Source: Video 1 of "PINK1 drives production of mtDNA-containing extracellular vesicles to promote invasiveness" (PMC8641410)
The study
The authors work with cultured human MDA-MB-231 breast cancer cells and study the extracellular vesicles these cells release, what is packed into them, and whether mitochondria and the mitochondrial kinase PINK1 have any part in it.

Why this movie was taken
It is the control in a set of four live-cell movies (control or PINK1 siRNA, each with vehicle or the mitochondrial uncoupler CCCP). The cell received a nontargeting siRNA and the vehicle DMSO (label "siNT DMSO"). GFP-CD63 (green) marks late endosomes/multivesicular bodies; DsRed-mito (red) marks mitochondria. Single panel, cells on fibronectin-coated glass, Zeiss LSM 880 Airyscan confocal in fast mode, 37°C, the two channels imaged separately. 500 frames, one every 0.59 s, about 295 s in all, played at 30 frames per second. No clock or scale bar is visible in the frames supplied.

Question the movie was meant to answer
In a control cell, how do late endosomes and mitochondria move and change over about five minutes, and how are they positioned relative to each other?

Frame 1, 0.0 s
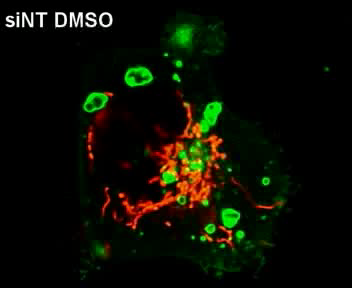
The CD63-positive late endosomes of this breast cancer cell sort membrane proteins and bud vesicles inward. The resulting multivesicular bodies can fuse with lysosomes, which degrade the contents, or with the plasma membrane, which releases the vesicles as exosomes. Mitochondria make ATP and continually fuse, divide and travel; in mammalian cells both organelles ride microtubules on kinesin and dynein and can touch one another. With PINK1 present and no uncoupler, this cell gives the baseline for how the two populations move and meet.

At the start, most mitochondria crowd into a dense network beside the unlabelled nucleus, probably around the microtubule-organizing centre. Others wrap the nuclear edge or run as slender tubules into the periphery, so the network is not wholesale fragmented, as strong uncoupling often makes it. Late endosomes range from small puncta to swollen compartments. Some show CD63 on a limiting membrane around a dark lumen, and the largest hold CD63-positive internal partitions, which could be intraluminal membranes or clustered, abutting endosomes. Several sit within the mitochondrial mass, and others lie beside peripheral tubules or apart from any mitochondrion. The overlapping signal there shows proximity, not mitochondrial material inside endosomes, and one frame cannot separate contact from chance crowding.

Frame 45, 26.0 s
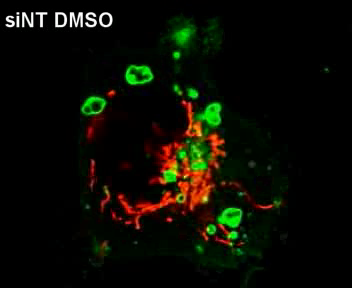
The cell sorts its CD63 compartments into movers and near-stationary ones. Small endosomes on the far side of the nucleus bunch together by about 4 s, line up and part again by 17 s, as if briefly bumping or tethering rather than permanently fusing. A smaller punctum leaves the tip of the perinuclear mitochondrial tubule at about 6 s and nears them by 15 s. Directed runs like this, probably by motors on microtubules, contrast with the swollen compartments, which mainly reshape in place, held by drag or tethers.

Mitochondria move too: segments along the nuclear edge shift and a gap opens between them, from sliding, fission or a focus change. Contacts turn over. A small endosome appears at the tip of a curved tubule by about 17 s and is still there at 26 s, while a large compartment separates from its short mitochondrial neighbour. Near the periphery, a small endosome moves in among tubules whose hooked arrangement has opened.

A ring-shaped endosome near the lamella margin runs inward by two to three of its own diameters between 21.8 and 23.6 s and dims; only a faint blur is left at 26 s. A motor-driven run out of the focal plane explains this better than fusion with the plasma membrane, because it heads away from the margin.

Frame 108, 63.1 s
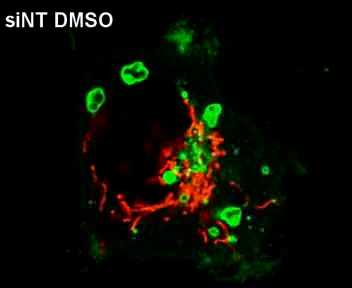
The cell keeps its late endosomes close to mitochondria while the individual contacts change. On the far side of the nucleus, one small endosome closes on another and abuts it at about 45 s, but the two part by 49 s. One then slides down beside the perinuclear mitochondrial tubule and fades by 51 s, probably leaving focus; the other moves to the tubule's tip by 63 s. This is touching and parting rather than fusion; in other cells, too, tethered lysosomes usually come apart instead of fusing (PMC9437119).

A ring-shaped endosome is sharp again near the lamella margin by about 36 s, after a faint body brightened there. It is probably the one that ran inward and dimmed, now back in focus, which argues against exocytosis.

Other meetings last. Tubules still bracket a second ring-shaped endosome closer to the network, and mitochondria curve around the rounded one inside the perinuclear mass, perhaps tethered or simply crowded. The endosome at the curved tubule's tip is gone, so that contact was temporary. Along the nuclear edge, two mitochondria meet end to end, which could precede fusion. The long peripheral tubule shows an intermittent gap, so fission is not established. The swollen compartment near the nuclear edge turns upright yet keeps its partition, suggesting a stable internal boundary.

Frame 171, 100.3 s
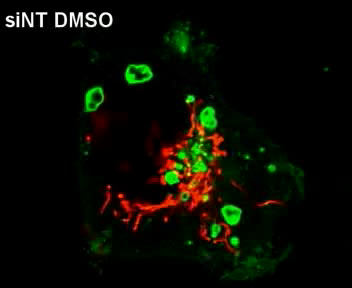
The late endosomes exchange small neighbours and remodel their membranes while staying near mitochondria. At about 94 s a small CD63 body appears within a second at the base of the peripheral ring-shaped endosome, after faint CD63 signal along the adjoining mitochondrial loop, so it probably docked there rather than budding out. Mitochondria now nearly encircle the pair, so this association persists. The swollen endosome below the perinuclear network carries a side lobe at 69–75 s, which shrinks until the body is rounded at 94–100 s; motor pulling followed by recoil would explain it, though a neighbour could have merged or detached. The compartment on the nuclear edge briefly shows a small tail at 88–94 s, and the endosome above the network becomes notched by 100 s without separating.

The small endosome at the perinuclear tubule's tip stays with it for some 37 s, making a tether more plausible than a chance meeting. Along the nuclear edge, the upper of the two mitochondria that met end to end shortens beside its partner until about 90 s, then fades, so fusion is unsupported.

A membrane fold carrying CD63 lengthens along the lamella margin by 88 s. The cell is therefore ruffling its edge, with some of the reporter in its plasma membrane.

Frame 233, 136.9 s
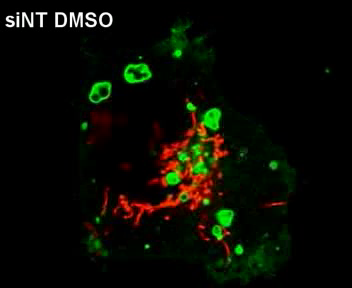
The late endosomes meet and part without visible fusion, and their deformation often reverses. A small CD63 endosome approaches the partitioned compartment along the nuclear edge, docks at about 121 s, slides over its rim and leaves by 129 s still distinct, so it was a visitor rather than a bud. In the lamella, a small endosome likewise closes on a ring-shaped one and abuts it at 122–125 s; a small body then leaves the ring's far side by 128 s, which fits passing contact better than fusion. The endosome above the perinuclear network loses and regains its notch without scission.

Contact with mitochondria persists while its geometry changes. The small perinuclear endosome now sits beside its tubule, whose tip extends past it, about 74 s into their association, which strengthens the case for a tether. Faint mitochondrial signal lines one side of the partitioned compartment from about 120 s. The mitochondrial loop around the peripheral ring-shaped endosome breaks up in the focal plane by 131–137 s, leaving fragments and a straight tubule; fission or movement out of plane could explain this. The swollen endosome draws nearer to the ring. Beyond them, the cell margin has spread into a ruffled, CD63-bearing lamella.

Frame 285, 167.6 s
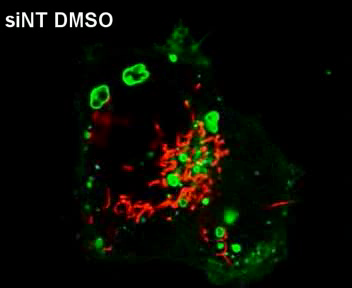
The late endosomes exchange neighbours, and some contacts with mitochondria end while others hold. The small CD63 body at the base of the peripheral ring-shaped endosome separates by 142 s and stays close by. Because it had arrived abruptly, undocking is more likely than scission. Mitochondrial tubules still flank the pair, and the one beside it gains a side branch from about 153 s, by fusion, branching or two tubules crossing. The adjacent swollen endosome loses its sharp rim and appears smaller, more likely drifting out of focus than shrinking.

The perinuclear tubule's companion becomes much smaller by 142 s, perhaps replaced by another endosome, and is gone by 162 s; the tubule then shows a gap below its tip. That association was therefore long-lived but not permanent. The mitochondrion on the partitioned nuclear-edge endosome becomes clearer from about 148 s, and the contact now spans roughly 48 s.

The ring-shaped endosome in the lamella shifts inward by about its own diameter from 158.7 s, dims and is gone by 161 s, much as a ring there did early on. It probably left the focal plane; the inward movement and the lack of local CD63 spread disfavour exocytosis. CD63 tagged with pH-sensitive pHluorin, which flashes on fusion, would decide (PMC5839777).

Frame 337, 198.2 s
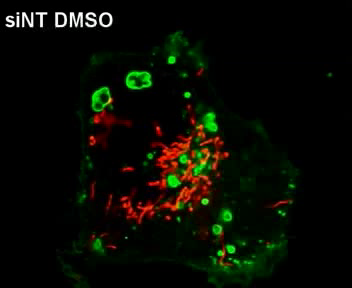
The cell makes and breaks a mitochondrial contact within seconds. One or more small CD63 endosomes reach the tip of the perinuclear tubule by 178 s, cluster there until about 188 s, then a round one sits clearly beyond the tip by 193 s. That suggests transient docking followed by motor-driven departure, though nearby endosomes entering focus could contribute. By contrast, the mitochondrion against the partitioned endosome on the nuclear edge stays there as that endosome turns and turns back, so the contact now spans about 80 s and is probably tethered. Farther along that edge, a mitochondrion meets a small CD63 endosome at 172–182 s, then curls into a C that holds a CD63 spot at 191 s. The spot is gone by 196 s, so any wrapping is brief.

In the periphery, the small compartment that separated from the ring-shaped endosome lies farther away, beside the tubule, whose side branch is gone, so the branch may have been crossing tubules. The swollen endosome fades, then a sharp rim returns by 198 s, supporting focal drift over shrinkage.

Across the nucleus from the swollen nuclear-edge endosomes, CD63-bearing ruffles appear outside the cell corner from about 187 s, probably a new protrusion.

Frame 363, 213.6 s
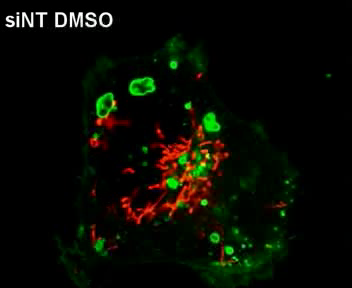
The cell re-forms an endosome–mitochondrion contact it had just broken. The small CD63 endosome beyond the perinuclear tubule's tip is back against it by about 203 s and remains there, so the apparent departure was a brief excursion; it could be loosely tethered or shuttling on a microtubule. A fainter punctum approaches this pair until about 208 s and then disappears, by merging or leaving focus.

The mitochondrion on the partitioned nuclear-edge endosome keeps its place, extending that contact to roughly 95 s, and a second mitochondrial mass meets the endosome's other end by about 210 s. Both swollen compartments and neighbouring mitochondria edge inward together, suggesting shared cytoplasmic movement, perhaps with retraction, rather than separate motor runs. Meanwhile, the ruffled protrusion across the nucleus spreads, so the cell extends one side as it draws in the other. A small endosome also appears beside another mitochondrion along that nuclear edge by 211 s.

In the periphery, the small compartment climbs the tubule, abuts its larger neighbour at about 204–206 s, then moves off beyond it and remains distinct at 213 s, so they did not fuse. An adjacent swollen endosome vanishes, reappears blurred and fades again, more like focal movement than exocytosis.

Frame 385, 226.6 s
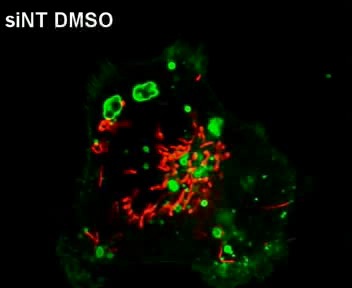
The cell carries its swollen nuclear-edge endosomes and their neighbouring mitochondria farther inward together, while the margin beside them also draws in; this strengthens the idea of local retraction or shared cytoplasmic movement. Across the nucleus the ruffled protrusion reaches its widest extent by about 227 s, so retraction and spreading go on together, probably as the cell shifts its polarity. The partitioned endosome turns and shows two dark lumens again, yet keeps its mitochondrion at its side, so that contact now spans about 107 s and looks tethered. The endosome above the network looks compact at 218 s, notched at 221–224 s and compact again by 227 s, another reversible deformation without scission.

Other contacts loosen or form. The perinuclear tubule's upper end fades and a gap opens below its small endosome, through retraction or loss of focus. In the periphery, the long tubule beside the ring-shaped endosome shortens above and keeps a bent base, perhaps through motors or cytoskeletal force. Next to the new protrusion, a mitochondrion swings from straight to hooked by 224 s, and its end meets a small CD63 endosome. A blurred CD63 body reappearing by the ring supports focal movement of the swollen endosome.

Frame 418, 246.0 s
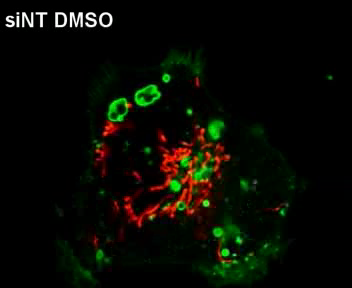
The cell keeps drawing in near the swollen nuclear-edge endosomes. The margin there recedes and shows fine streaks like retraction fibres, while both endosomes and nearby mitochondria shift inward, supporting shared movement; the protrusion across the nucleus persists. The two endosomes also come closer together, and the mitochondrion on the partitioned one now sits between them. That contact has lasted about 126 s, strong evidence for tethering. A small ring-shaped endosome first drifts inward with the margin, then steps toward the neighbouring swollen endosome between 239.5 and 243 s. This looks more like a brief motor-driven move than bulk flow; no fusion is visible.

Other contacts end. The perinuclear tubule's faint upper segment disappears from this plane, leaving its small endosome isolated, and the hooked mitochondrion near the protrusion becomes a short fragment without its CD63 partner, through retraction or loss of focus. The looped mitochondrion beside the nucleus opens, while the endosome above the network becomes notched, without dividing.

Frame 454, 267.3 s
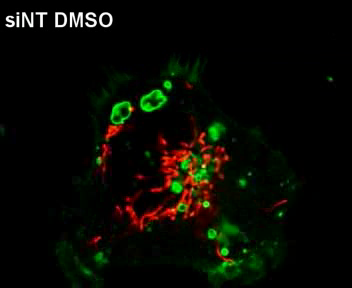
The cell continues to retract near the swollen nuclear-edge endosomes: streaks like retraction fibres lengthen along the margin while both endosomes, the small ring-shaped one and a nearby mitochondrion shift inward. Their shared movement favours cytoskeletal or cytoplasmic flow over separate motor runs. The mitochondrion on the partitioned endosome travels with it, so that contact now spans about 147 s. In fibroblasts, late endosome–mitochondrion contacts are either transient or hold for tens of seconds (PMC8076251), so this one is unusually long.

Elsewhere on the nuclear edge, a small CD63 endosome creeps along a mitochondrion until about 260 s, then moves farther along by 264 s. A short motor-driven run on a microtubule running beside both organelles is a likely cause.

The perinuclear tubule's upper part reappears by 257 s as its small endosome fades. Both are probably passing through the focal plane, so the fate of their contact is unclear.

In the periphery, the blurred endosome near the curved tubule regains a sharp rim and lies closer to the perinuclear mass, while a second endosome stays in the tubule's bend.

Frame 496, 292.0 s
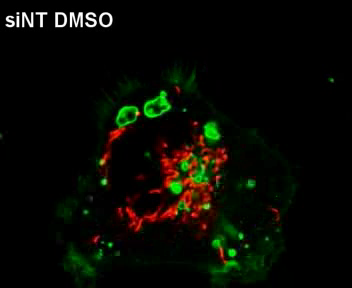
The cell brings a small ring-shaped endosome into contact with the swollen nuclear-edge endosome it had been approaching. It first moves slightly toward the margin, turns back after about 280 s and abuts the larger compartment by 286 s, remaining as a bud-like bump at 292 s. This fits motor-driven approach and docking, perhaps before fusion, but it still looks distinct, so merging is not shown.

The mitochondrion on the partitioned endosome stays attached, extending that contact to about 172 s. Mitochondrial segments farther along the nuclear edge form a nearly continuous strand by 280–284 s, through end-to-end contact, fusion or return to focus. One CD63 endosome stays on this strand; a second appears beside its far end at about 278 s and grows clearer by 288 s.

Peripheral contacts are looser: the curved tubule straightens and its endosome sits slightly apart, while a mitochondrion in the lamella beyond it bends into a hook after 276 s. Over five minutes, this control cell thus combines a few lasting associations with many brief ones.

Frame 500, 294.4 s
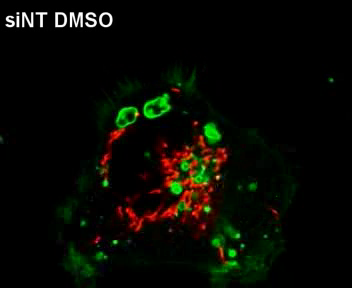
The cell pulls the newly docked small endosome more tightly against the swollen nuclear-edge compartment. It was a round bud at 292 s, but from about 292.6 s it sits lower and broader, with CD63 bright where the two meet. Closer docking, early fusion or a simple rotation could each explain this. No content mixing can be seen, so fusion remains unproven.

Along the nuclear edge, the CD63 endosome on the mitochondrial strand gives way at about 293 s to a faint, broken signal slightly farther along, toward the second endosome. It probably began a short run or left focus, while the second endosome holds its place. The mitochondrion on the partitioned endosome is still attached, after about 174 s.

A short mitochondrion near the retracting margin swings to lie along it, and the hooked one in the lamella shortens and straightens, by bending or leaving focus. To the last frame, steady associations persist beside contacts that change within a second or so.

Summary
This cell holds many late endosomes near a dense perinuclear mitochondrial network while the individual contacts keep changing. Small CD63 endosomes make intermittent runs, probably by motors on microtubules, and swollen compartments mostly turn and deform in place. One small endosome stayed at a perinuclear mitochondrial tubule from about 63 to 137 s, and the tubule's tip was revisited at 178–188 s. A mitochondrion has lain on the partitioned nuclear-edge endosome faintly since about 120 s and clearly since about 148 s. In the periphery, mitochondria looped around a ring-shaped endosome near 100 s, and that loop broke up in this plane by 137 s. Endosomes often touched and parted: pairs separated at about 49, 128 and 206 s, and a small body that joined the ring at about 94 s was free again by 142 s. The cell also changed shape. One margin spread into a ruffled lamella up to about 140 s, a corner pushed out from about 187 s, and from about 200 s the opposite margin retracted, with the swollen endosomes moving inward. By 286 s a small endosome had docked on one of them. Fusion, fission and exosome release were not established; a lamella endosome that twice seemed to vanish first moved inward, so it probably left focus.

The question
The movie answers this partly. Motion and rearrangement are clear: small endosomes come and go within seconds, swollen ones reshape slowly, and mitochondria slide, curl and bend. The two populations mix in the perinuclear mass throughout (0.0 to 294.4 s), with looser pairings in the periphery. Lasting association is best shown at the nuclear edge at 198.2, 246.0 and 294.4 s, and encirclement at 100.3 s. True membrane contact, chance crowding and transfer of mitochondrial material cannot be settled from one optical plane. As one control cell, it gives a baseline and shows nothing about PINK1, CCCP or vesicle cargo.

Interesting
1. The nuclear-edge mitochondrion follows its endosome through turning and inward movement for at least 145 s, and about 174 s counting the faint early signal, which suggests a tether. In fibroblasts, stable contacts of this kind were seen for tens of seconds (PMC8076251). I am moderately confident. Split-fluorescent contact reporters, electron microscopy of the same cell, and depletion of candidate tethers would test it.

2. The swollen compartments keep CD63-positive partitions at most times through five minutes of deformation. These could be internal membranes, or abutting endosomes that do not fuse. Their presence is fairly certain, their nature is not, and GFP-CD63 overexpression could cause the swelling. Correlative electron microscopy, fluid-phase dextran and endogenously tagged CD63 would distinguish these.

3. After about 200 s, swollen endosomes and nearby mitochondria move inward with the retracting margin, while a CD63 punctum outside the cell shifts only about a fifth as far, so drift alone is unlikely. Because a new protrusion spread across the nucleus from about 187 s, the cell may be changing its polarity, with actomyosin-driven retraction carrying the organelles, though illumination stress might also trigger it. I am fairly sure of the movement, less of its cause. Myosin II inhibition, an actin marker and lower light would test this.

